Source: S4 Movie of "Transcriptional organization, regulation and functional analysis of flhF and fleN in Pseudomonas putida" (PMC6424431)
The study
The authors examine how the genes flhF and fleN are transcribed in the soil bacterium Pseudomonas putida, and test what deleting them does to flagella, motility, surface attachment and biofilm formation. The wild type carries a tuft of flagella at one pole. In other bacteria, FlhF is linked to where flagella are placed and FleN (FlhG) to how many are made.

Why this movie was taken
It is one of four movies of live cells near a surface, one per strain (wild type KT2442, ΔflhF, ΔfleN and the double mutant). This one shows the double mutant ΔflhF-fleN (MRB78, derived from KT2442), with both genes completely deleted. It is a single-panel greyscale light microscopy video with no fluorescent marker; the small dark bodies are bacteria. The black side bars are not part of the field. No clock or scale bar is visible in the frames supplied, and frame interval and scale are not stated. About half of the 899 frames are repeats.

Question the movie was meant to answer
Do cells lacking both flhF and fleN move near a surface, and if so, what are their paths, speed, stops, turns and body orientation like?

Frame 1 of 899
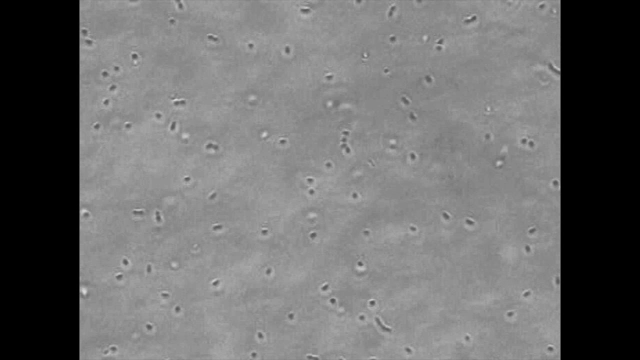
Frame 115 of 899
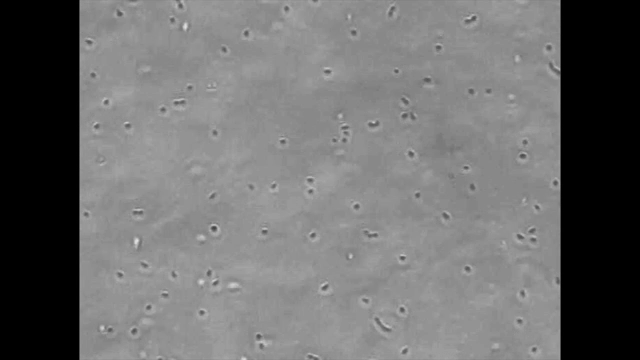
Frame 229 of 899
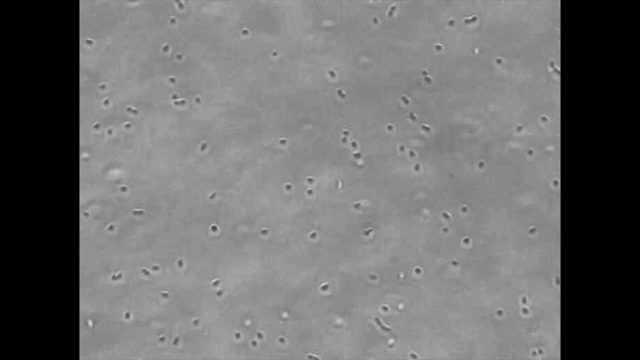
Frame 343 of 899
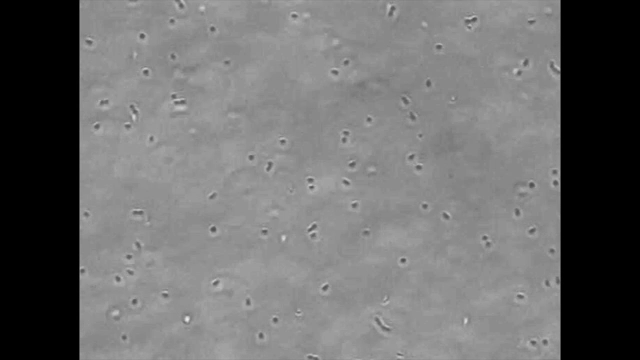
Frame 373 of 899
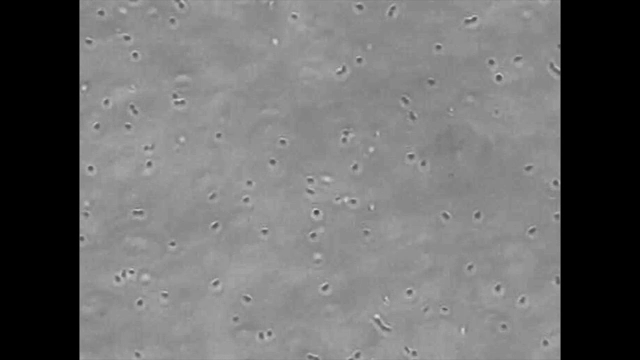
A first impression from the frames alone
Directed swimming persists without FlhF and FleN and bends strongly clockwise. Seen: many cells follow arcs in different directions past fixed neighbours. In the notes' tracking, about 74% of roughly 500 segments bend clockwise, 13% counterclockwise and the rest are nearly straight; whole loops occur. Known: in wild-type P. putida near a coverslip, pushing cells turn right and pulling cells turn left (PMC5711944), while a Vibrio double mutant is mostly aflagellate (PMC7226244). Inference: a flagellar machine still assembles here, and most cells stay in one swimming mode or carry misplaced flagella that tighten the curves. The ΔfleN companion movie reportedly shows less bias, so losing FlhF as well may change path handedness rather than only reduce motility. Some cells were counted more than once.

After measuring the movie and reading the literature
Mutant bacteria circle clockwise near the surface
Soil bacteria missing two flagellum-control genes still swim, and 125 of 202 path segments of dark-looking cells in this one movie bend clockwise (28 bend the other way), which the authors already reported; bright-looking, probably out-of-focus cells show no such preference.

The cause of the bend could not be tested: there is no focus series, opposite surface, labelled flagellum or non-flagellated movie, and only one movie per strain.

What is seen is clear. Cells lacking FlhF and FleN swim, and most genuine dark bodies bend clockwise: 125 of 202 segments, 28 counterclockwise, 49 near straight. Keeping one segment per space-time block leaves 79 clockwise and 16 counterclockwise of 126, and the bias holds in both halves of the movie and in each half of the field. The field is still, shuffled frames leave 1 track against 290, and mirroring reverses the counts.

The bias is not general. Bright bodies without a dark partner are balanced, 71 to 59 of 232, and dark flanks of bright bodies lean counterclockwise, 12 to 30 of 88. Counting dark and bright bodies together, 196 of 434 bend clockwise. The first reader's 74% is therefore near the dark-body figure and too high for all swimmers. My first draft called faint dark bodies unbiased; removing flanks showed that to be contamination.

Wall torque explains this best, if dark bodies are those close to the glass. That link is inferred. Curvature rises with darkness between tracks, but not within single tracks, and sharp ΔfleN bodies are not significantly biased (24 to 19).

Against ΔfleN (71 to 67 of 219) the dark double-mutant bodies curve more, by -0.66 deg/px [-0.87,-0.46]. Focus and contrast differ between the movies, so this cannot be assigned to FlhF. A changed handedness is not supported: the authors report clockwise bends in ΔfleN too, and the two full ΔfleN loops are clockwise. Wild type and ΔflhF gave too few tracks.

The source paper states the main finding: an 'exacerbated tendency to clockwise-bent trajectories', with wall torque and pushing as the explanation. S2 Fig draws repeated circles in three of five double-mutant tracks, and stains show flagella. The nearest other paper, PMC5711944, already shows pushing wild-type P. putida turning right near glass.

Left as new are a count and a caution: the bias belongs to one optical class of bodies, so strains should be compared only at matched height.

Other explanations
1. Losing FlhF as well as FleN tightens the curves. For: genuine dark bodies exceed ΔfleN by -0.66 deg/px [-0.87,-0.46]; the authors say 'exacerbated'. Against: focus and contrast are not matched, and bright double-mutant bodies match ΔfleN. Untested cause; about 35% that a real part remains. A change of handedness as such has no support: the authors report clockwise in ΔfleN too and the two ΔfleN loops over 300 degrees are CW.
2. More time in pushing mode after FleN loss (the authors' view). Compatible with the best explanation; swimming mode is not visible and I did not measure reversals. About 45%.
3. Flow or drift: rejected; under 2%.
4. Tracking artefact: shuffle and mirror tests argue against it; under 3% for the sign. It did distort my faint tracks, as corrected in a check.
5. Selection: tight circlers may stay in view longer and give more segments. Inference; the block-thinned count (79/16 of 126) limits but does not remove it. About 30% as a contributor to the percentage.

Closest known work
Nearest: PMC6424431 (source, opened): same strain, same movie, same bias, same wall-torque idea. Left as new: only the counts and the dark/bright split, which is a measurement caution. PMC5711944 (passages read): wild-type P. putida near a coverslip, curved pushers right, pullers left, wrapped mostly straight; labelled flagella, no fleN or flhF mutants in the passages read. PMC7226244 (passages read): Vibrio alginolyticus lacking both genes is mostly nonflagellated; species contrast. PMC11620751 (passages read): P. putida ΔflhF spreads less with altered flagellar number and placement; no double mutant in the passages read. PMC13556257 (passages read): P. aeruginosa ΔfleN has helical, meandering 3D paths. PMC12826062 (passages read): FlhF/FlhG review; no path curvature in the passages read. PMC4438609 (not opened, abstract opening only): circling direction depends on surface properties.

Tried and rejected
Drift and flow. Chance linking by shuffled frames. Sign by synthetic circle and mirror. Halo double counting: bright tracks with a dark partner removed (162 of 394, 65 CW/40 CCW), dark flanks of bright bodies removed (88 of 290). The draft claim that faint dark bodies are unbiased: withdrawn, 77 of 97 were flanks; genuine faint dark bodies are biased, 31 CW/12 CCW. Within-track focus effect: none found. The sharpest quartile of all bright tracks leans CW (44/19), but it includes halo tracks. Ratio-based sharpness is not monotone in dark tracks. Lower thresholds for wild type and ΔflhF: discarded; for wild type the shuffled null (120, 214) exceeds the data (45, 78), and ΔflhF gave 10 and 18. Dark-polarity ΔfleN: 95 CW/80 CCW of 300, -0.07 [-0.16,0.02]. Near-repeat frames skipped (47 flagged in the main movie).

